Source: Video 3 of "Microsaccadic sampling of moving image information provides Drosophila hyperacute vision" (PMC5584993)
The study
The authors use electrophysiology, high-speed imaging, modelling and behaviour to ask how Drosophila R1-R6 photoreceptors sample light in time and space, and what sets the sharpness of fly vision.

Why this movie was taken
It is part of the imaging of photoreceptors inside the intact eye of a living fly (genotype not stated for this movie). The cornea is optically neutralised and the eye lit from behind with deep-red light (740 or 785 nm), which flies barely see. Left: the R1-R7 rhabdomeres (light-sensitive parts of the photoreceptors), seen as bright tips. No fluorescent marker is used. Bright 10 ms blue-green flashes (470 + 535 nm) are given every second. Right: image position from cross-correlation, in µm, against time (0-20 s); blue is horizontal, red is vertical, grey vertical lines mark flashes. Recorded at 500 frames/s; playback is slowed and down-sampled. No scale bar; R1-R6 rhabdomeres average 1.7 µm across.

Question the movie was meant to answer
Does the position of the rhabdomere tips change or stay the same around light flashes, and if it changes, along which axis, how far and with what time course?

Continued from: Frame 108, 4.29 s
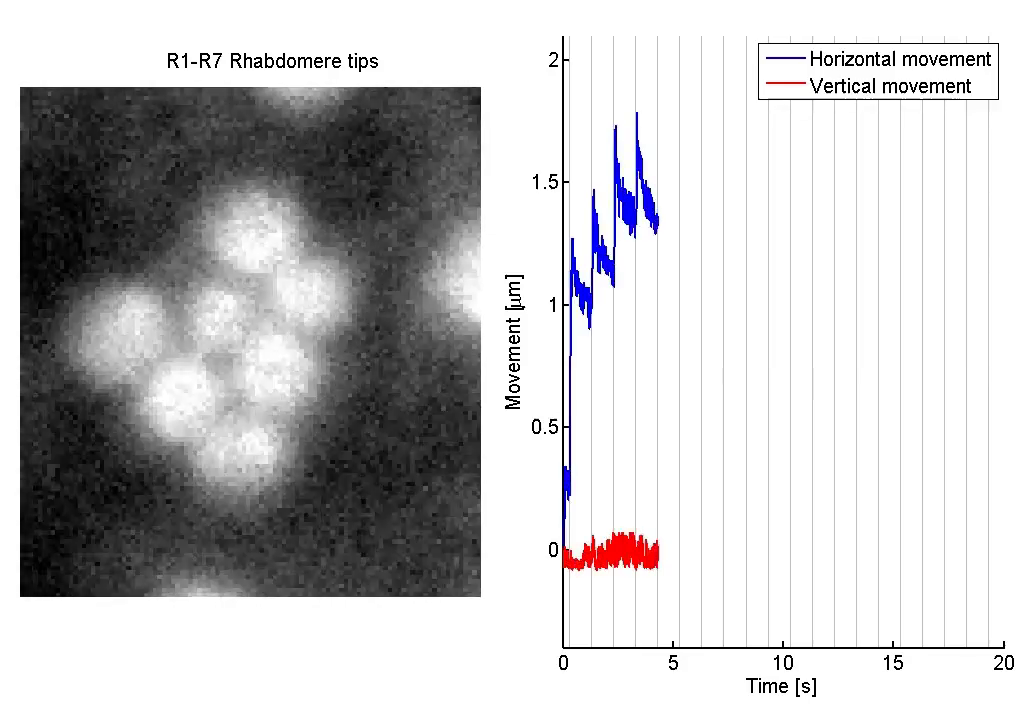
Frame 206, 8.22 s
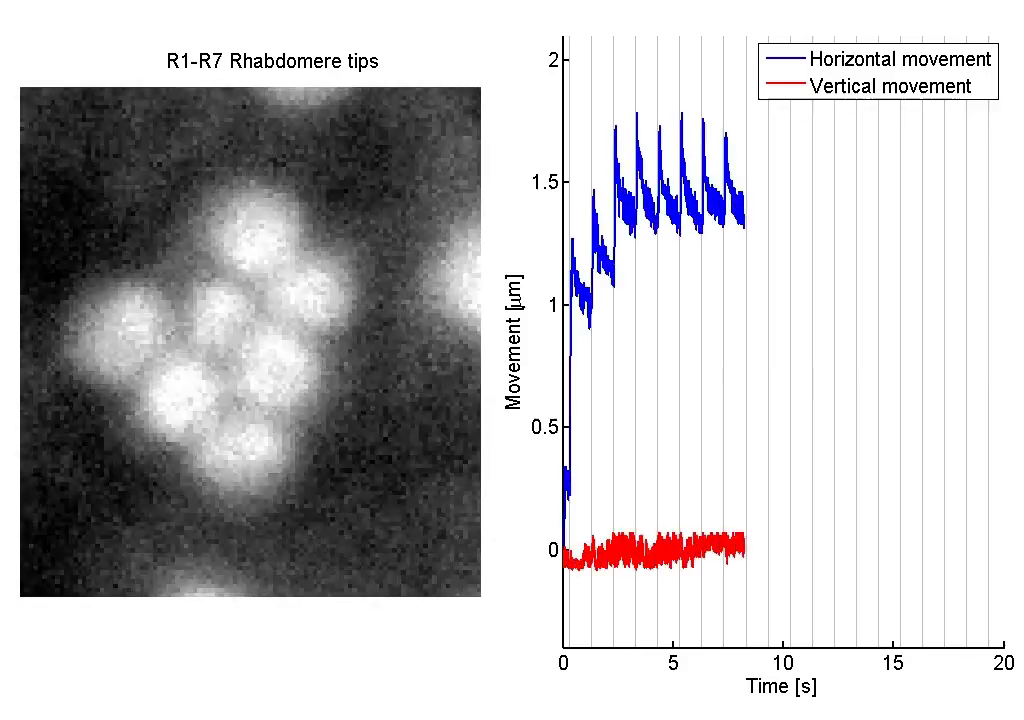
The photoreceptors have settled into a steady rhythm: each flash drives one fast sideways jump, and the tips return to the same resting position before the next. Flashes five to eight carry the horizontal trace from about 1.37 µm to 1.69-1.78 µm, roughly a fifth to a quarter of a rhabdomere's width, without consistent fading. The vertical trace moves up slightly but stays within its jitter.

After the eighth flash the tips peak at about 0.12 s and turn back; most of the return takes another 0.2-0.3 s, with a slower tail. The first response peaked at nearly the same delay but kept most of its displacement. PIP2 resynthesis, with a half-time near 40 s after heavy depletion (PMC4712823), is too slow to reset the tips each second. Each 10 ms flash therefore probably spends only a small share of the lipid, while calcium-dependent restraint of phospholipase C and elastic recoil end the jump.

The offset of roughly 1.1 µm from the pre-flash position no longer grows, as expected if a one-off retinal or eye shift has ended or contraction has reached a balance. In head-fixed flies, muscle-driven retinal drifts are typically 10-100 times slower than photomechanical jumps (PMC8894348), which favours contraction here, but the intact trapezoid still cannot exclude flash-evoked muscle activity.

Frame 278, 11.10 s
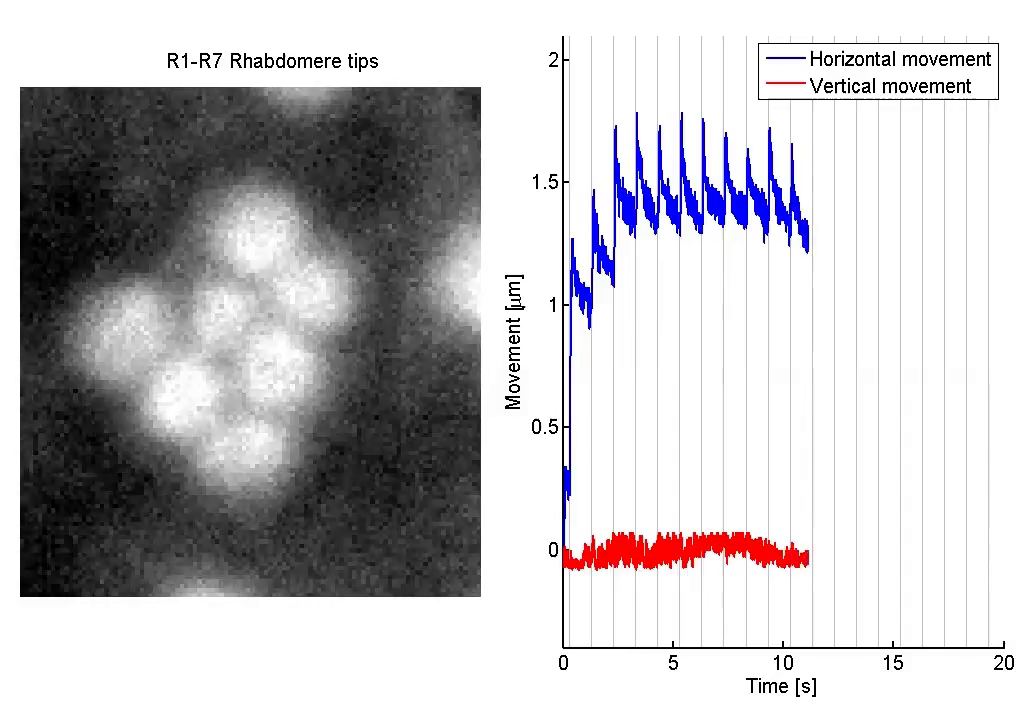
The photoreceptors keep twitching the same way with flashes nine to eleven, while their resting position begins to slip back. The horizontal trace peaks at about 1.64, 1.72 and 1.66 µm, excursions of roughly 0.25-0.35 µm. The eleventh response rises, peaks and turns back within about 0.12 s, then relaxes more slowly. The light-triggered step is thus slightly smaller than before but shows no steady fading, so phototransduction still responds to each flash and its PIP2 supply does not appear to be running out.

The resting level eases from about 1.37 to nearer 1.28 µm, so the settled baseline in the last note was only temporary. Because it falls while the fast responses persist, the lasting offset probably has partly separate causes, such as slow retinal muscle tone or eye drift, though gradual re-expansion of the microvilli is possible. The vertical trace also sinks by about 0.05-0.1 µm without a clear link to individual flashes, which suits slow drift. All seven tips still move as an intact trapezoid.

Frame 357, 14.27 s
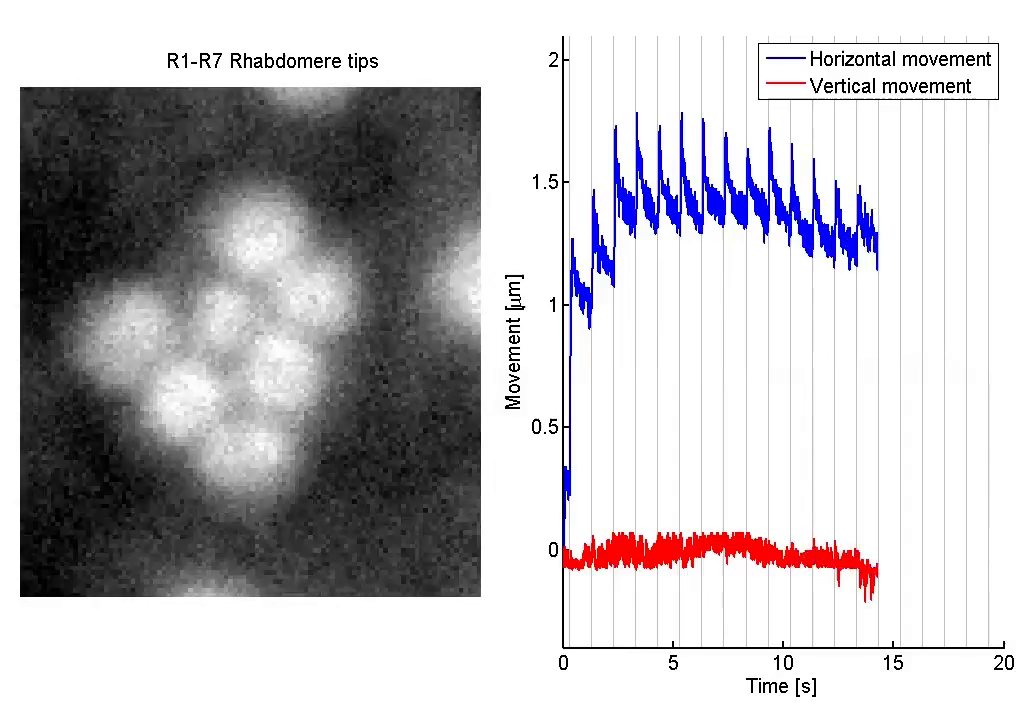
The photoreceptors still answer each flash with a sideways jump, but the jumps are becoming smaller. Horizontal peaks fall from about 1.60 to 1.50 and 1.47 µm over flashes twelve to fourteen, while the resting level slips only slightly, from about 1.27 to 1.24 µm. The excursions therefore shrink from roughly 0.32 to 0.23 µm, which modestly revises the last note's "no steady fading". Light adaptation or incomplete PIP2 restoration could weaken the contraction, but three flashes are too few to separate this from variation.

The fourteenth response again rises within about 0.1-0.2 s, but its return is ragged. The vertical trace simultaneously sinks toward -0.1 µm, with irregular dips to about -0.2 µm that outlast the flash. Such movement off the usual axis looks like an added eye, body or retinal-muscle motion rather than phototransduction. The trapezoid remains intact, so the light-linked shift is still a shared movement, now on a less stable background.

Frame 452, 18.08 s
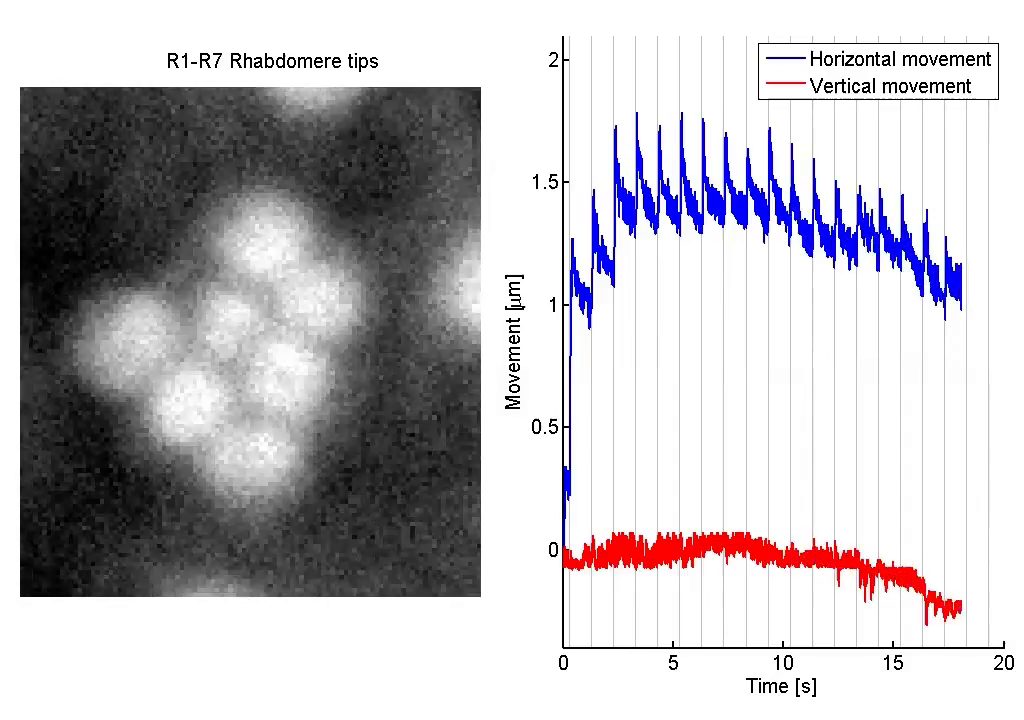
The photoreceptors keep making flash-triggered sideways jumps of nearly constant size while the whole array drifts underneath them. Flashes fifteen to eighteen drive excursions of about 0.2-0.25 µm. Their peaks fall from roughly 1.46 to 1.28 µm mainly because the resting level falls, from about 1.25 to 1.05 µm. The shrinkage in the last note has therefore not continued. The excursions have levelled off at somewhat less than half of the largest repeated early ones, as expected if light adaptation has set a lower gain or PIP2 has settled at a lower level.

The eighteenth response again rises fast and is mostly reversed within about 0.4 s. The vertical trace meanwhile sinks to about -0.23 µm, with one sharp dip near flash seventeen that is not repeated at flash eighteen. This oblique drift is slow and not flash-locked, and the trapezoid stays intact, so eye, body or retinal-muscle drift is likelier than phototransduction. The repeatable light response remains sideways, though its motor, microvilli or muscle, is still unresolved.

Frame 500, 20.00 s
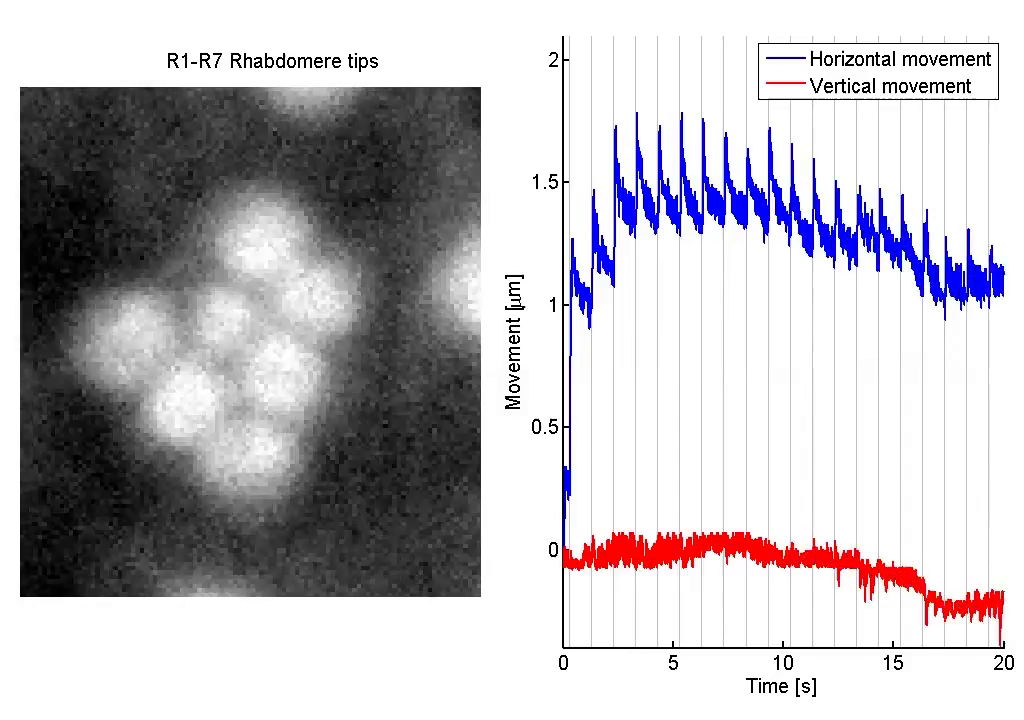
The photoreceptors answer the last two flashes with the same quick sideways jump, and the final one is weaker. The horizontal trace peaks near 1.31 and then 1.24 µm from a resting level of about 1.05-1.1 µm, so the excursions are only about 0.25 and 0.15 µm. The response may therefore still be declining slowly, perhaps through light adaptation or incomplete PIP2 restoration, although one small jump could be variation. The drift has paused on both axes, and a brief vertical dip to about -0.39 µm half a second after the last flash looks like a separate eye or muscle movement.

Over twenty flashes the tips move repeatedly along one axis, after the first flash mostly by 0.2-0.6 µm, peaking at about 0.1 s and relaxing over hundreds of milliseconds. About 0.8 µm of displacement from the position just before the first flash remains, so it probably includes a non-phototransduction shift. In isolated photoreceptors, contraction needs phospholipase C but not the light-gated TRP and TRPL channels (PMC8945425). Living flies lacking both channels could identify the motor here: PIP2-driven contraction should survive without the electrical signal, whereas a visually evoked muscle twitch should not.

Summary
R1-R6 photoreceptors capture light in rhabdomeres, rods of microvilli whose tips lie behind the lens. In other work, photoactivated rhodopsin drives phospholipase C to cleave PIP2, and isolated cells contract; this needs phospholipase C but not TRP or TRPL channels (PMC8945425). Here all seven tips, probably R1-R7, shift sideways together after flashes.

A movement of 0.2-0.3 µm precedes any flash. The first flash (0.3 s) then drives about 1 µm of travel, peaking near 0.43 s and only partly reversing. Flashes two and three add further displacement. From about 3 to 8 s the system is regular: each flash gives a jump of roughly 0.3-0.4 µm that relaxes before the next. From about 10 s the resting position slips back and jumps shrink, to about 0.15-0.25 µm by 19-20 s. About 0.8 µm of displacement from the immediate pre-flash position remains; roughly 0.3 µm of the plateau is lost.

PIP2-driven contraction is the probable motor of the fast jumps, but the movie does not identify it. The relaxation between flashes is too quick for wholesale PIP2 resynthesis, whose half-time is about 40 s after heavy depletion (PMC4712823), so phospholipase C shut-off and elastic recoil are likelier.

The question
The tips move. After the first flash, they shift repeatedly in one direction along the horizontal axis, typically by 0.2-0.6 µm (a tenth to a third of a rhabdomere's width). The movement begins within about 40-60 ms, peaks at about 0.1 s, has lost half of that height about 0.15 s later, and is nearly over by 0.6-0.8 s. The vertical trace has no consistent flash-locked response (below 0.02 µm on average); its late fall to about -0.2 µm and sharp dips look like other motion.

The movie answers this clearly for axis, typical size and time course: see 1.64, 8.22 and 20.00 s. It answers only partly for the first flash's 1 µm (0.48 s), which may include an eye or retinal shift, although a similar size and timing (about 0.9 µm, 0.15 s) appear in the study's Video 4, where the lens moves only about 0.1 µm. It shows neither the motor nor the anatomical direction, and it does not plot movement along the optical axis.

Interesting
1. The resting position ratchets up over three flashes, then slips back, while the fast jumps continue. A lasting retinal or eye shift may add to the light response. Moderately sure they are separable: muscle-driven drifts in head-fixed flies are typically 10-100 times slower than light-evoked jumps (PMC8894348), though flies can also make fast retinal saccades (PMC10103069). Test: follow lens and tips together for the full 20 s, with and without flashes, and after immobilising retinal muscles.

2. The central tip, probably R7, moves with R1-R6 by the same amount, and the ommatidia above and below move almost as far and at the same time. R7 usually carries UV-sensitive rhodopsin. Within an ommatidium, one activated photoreceptor can move its neighbours by mechanical coupling (PMC8894348), which could explain R7; the other ommatidia could be responding to the same flash, or the whole retina could be moving. The shared motion is clear; its cause is not. Test: light one ommatidium only, and restore phototransduction only in R1-R6 or only in R7.

3. Jumps roughly halve over the second ten seconds. This could be light adaptation or slow, incomplete PIP2 restoration, but drift makes me only moderately sure. Test: vary flash interval and intensity, slow PIP2 resynthesis genetically, and compare phospholipase C mutants with flies lacking TRP and TRPL in the living eye; isolated ommatidia lacking both channels do contract in the study's Video 2.

